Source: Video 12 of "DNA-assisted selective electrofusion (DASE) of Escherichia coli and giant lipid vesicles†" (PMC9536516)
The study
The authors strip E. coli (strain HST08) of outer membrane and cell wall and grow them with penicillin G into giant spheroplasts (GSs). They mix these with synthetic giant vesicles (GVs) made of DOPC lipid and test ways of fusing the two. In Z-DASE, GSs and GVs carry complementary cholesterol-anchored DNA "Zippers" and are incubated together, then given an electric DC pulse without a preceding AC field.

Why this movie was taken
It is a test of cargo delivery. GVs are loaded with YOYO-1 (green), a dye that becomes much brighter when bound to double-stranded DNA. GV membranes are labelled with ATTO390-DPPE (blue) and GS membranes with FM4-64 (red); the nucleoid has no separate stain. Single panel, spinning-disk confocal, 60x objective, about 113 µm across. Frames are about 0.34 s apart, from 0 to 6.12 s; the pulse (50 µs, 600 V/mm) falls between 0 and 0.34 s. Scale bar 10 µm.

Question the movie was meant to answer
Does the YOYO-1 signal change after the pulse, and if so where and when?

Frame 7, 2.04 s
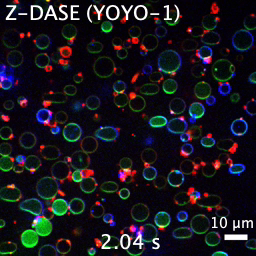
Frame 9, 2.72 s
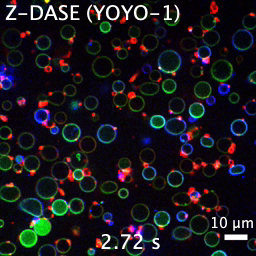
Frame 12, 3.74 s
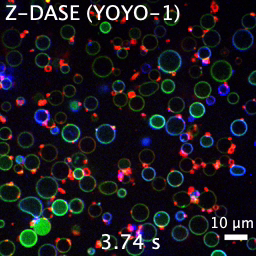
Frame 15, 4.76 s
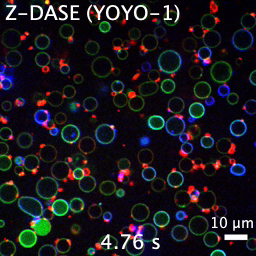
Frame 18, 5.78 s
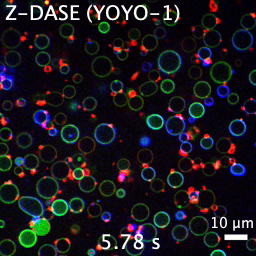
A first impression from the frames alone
Two kinds of lumen signal: one stays even and bright, the others fade to rim-dominated. Seen: the brightest vesicle keeps an even lumen with little rim contrast to frame 19. Its touching neighbour and the third filled vesicle come to have rims brighter than their interiors. The notes report about a 40% lumen loss in the neighbour with total signal steady. Established: YOYO-1 stains RNA as well as DNA, and an intact chromosome should look clumpy, not even. Inference: the stable lumen may hold soluble nucleic acid from a spheroplast (RNA, ribosomes or dispersed DNA). The fading lumens may hold short cholesterol-anchored Zippers that return to the membrane. The rim-to-lumen ratio over time could then separate delivery from Zipper staining without resolving a neck.

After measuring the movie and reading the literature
One vesicle stays evenly lit; neighbours become rings
After an electric pulse, one vesicle apparently joined to a bacterial spheroplast stays evenly lit with DNA dye while two bright neighbours dim inside and keep bright rims, but across the whole field this is not a clean split into two kinds.

The test that would decide this cannot be run here: tethered, YOYO-1-loaded vesicles pulsed without spheroplasts, or with nucleases. Two tests that could be run came out against a clean two-class reading. Red (spheroplast) contact does not predict rim/lumen or retention in Z-DASE, and rim/lumen itself falls with lumen brightness.

What is seen in the three named vesicles is as the first reader said. A peaks at 222 and ends at 192 with almost no rim contrast. B and C lose about 40% of their lumen and become ring-like. Saturation and bleaching do not explain it. Total signal is not steady; it falls 12-16%.

Across the field, retention is continuous and A lies at its upper end (23 hand-picked vesicles). Late rim/lumen puts A (1.00) and (124,164) (1.87) below the 21 others (2.39 or more). But among 40 automated tracks others come low too, one at 1.38 with no red contact.

In NSE, without DNA tethers, one vesicle fuses and becomes evenly green, and 0 of 14 tracks gain a rim. In L-DASE, rims jump in 95 of 182 tracks; one fused and one spheroplast-touching vesicle are even and rim-poor. L-DASE lumens mostly do not fade (median retention 0.87), and its fused core drops from 224 to 143, so decay does not mark fusion.

Rims often begin as crescents. In 14 selected Z-DASE vesicles relaxation slows with size, D about 4.3 um2/s; 24 selected L-DASE vesicles give 4.6 with a weaker size trend. This fits dye on something mobile in the membrane. That it is tether DNA is inference, resting on one small NSE movie.

A's contact with a red body that collapses onto it supports fusion, as the paper concludes. Whether RNA or DNA holds the dye is open: stained nucleoid material also spreads evenly in an NSE movie.

Zippers returning to the membrane is not established for B or C: their outer bands gain little or nothing, and a faint NSE lumen weakens without tethers.

The paper plots A only; Fig. 8, S7 and S8 were opened. What is left is modest: in two DNA-tethered movies many vesicles besides the apparent fusion brighten, so a YOYO-1 flash alone does not show delivery.

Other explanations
1) Brightness. For: rim/lumen falls with lumen brightness in both DNA movies (rho -0.49, -0.66), and A is brightest. Against: retention is unrelated to initial brightness, and L-DASE (191,117), lumen about 71, is rim-poor. About 15% as the main cause of A's even look. Saturation about 2%.
2) Photobleaching. Against: B and C rims hold while lumens fall. About 3%.
3) Leak, or dye leaving the lumen, rather than return to the membrane. For: totals fall 12-16%; B's inner sum drops 7,950 with no outer gain (-600); C's drops 5,250 for +920. Background green rises 1.9 to 5.4 here and 1.5 to 3.8 in L-DASE, not in NSE, though blur could add to it. By eye, one NSE chain vesicle is faintly green at frame 8 and weaker by frame 19 with no tethers and no clear rim, and one NSE track falls 17 to 7 (possibly disturbed by the adjacent fusion). Against: the median rim rises 39.8 to 51.9 after the pulse. About 45%.
4) One continuum. For: retention is continuous; L-DASE (58,172) keeps its lumen (41 to 46) with a rim (2.65); the fused L-DASE core falls 224 to 143 (whole blob -14%) while rim-poor. About 50% for the non-fused population.
5) B and C also took up spheroplast nucleic acid. Not excluded; B touches a red particle. About 20%.
6) Rim dye is on lipid, not DNA. Against: no rim jump in 14 NSE tracks, a small set. About 15%.

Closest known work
PMC9536516 (source; the only paper opened, and the nearest known): same movie, same vesicle A and its stable lumen, read as delivery. Left over: the measured fading and rims of the other vesicles, and the crescent relaxation.
Not opened, title and opening only: PMC3799460 (YOYO-1 re-equilibrates slowly on DNA); PMC6544639 (dye uptake by electroporated giant vesicles); PMC4167692 (cell-giant vesicle electrofusion). They are leads, not tests.
Eight searches of titles and abstracts showed no rim-to-lumen YOYO-1 comparison; that is weak evidence of absence.

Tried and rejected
First tracker returned nothing. Red contact failed to predict class or retention in Z-DASE. FM4-64 rim gain does not separate A from B. The section budget does not show lumen loss returning to the rims of B and C. Retention as a class marker failed: continuous here, mostly stable in L-DASE. Rim/lumen as a clean marker failed in the automated set. Small tracks were not used for class. Crescent direction is not uniform: lower quartile of phase 18 degrees in Z-DASE and -77 in L-DASE, and the 24 L-DASE vesicles used for D were chosen for a lower-pole crescent (radius trend only rho 0.50, p=0.013).

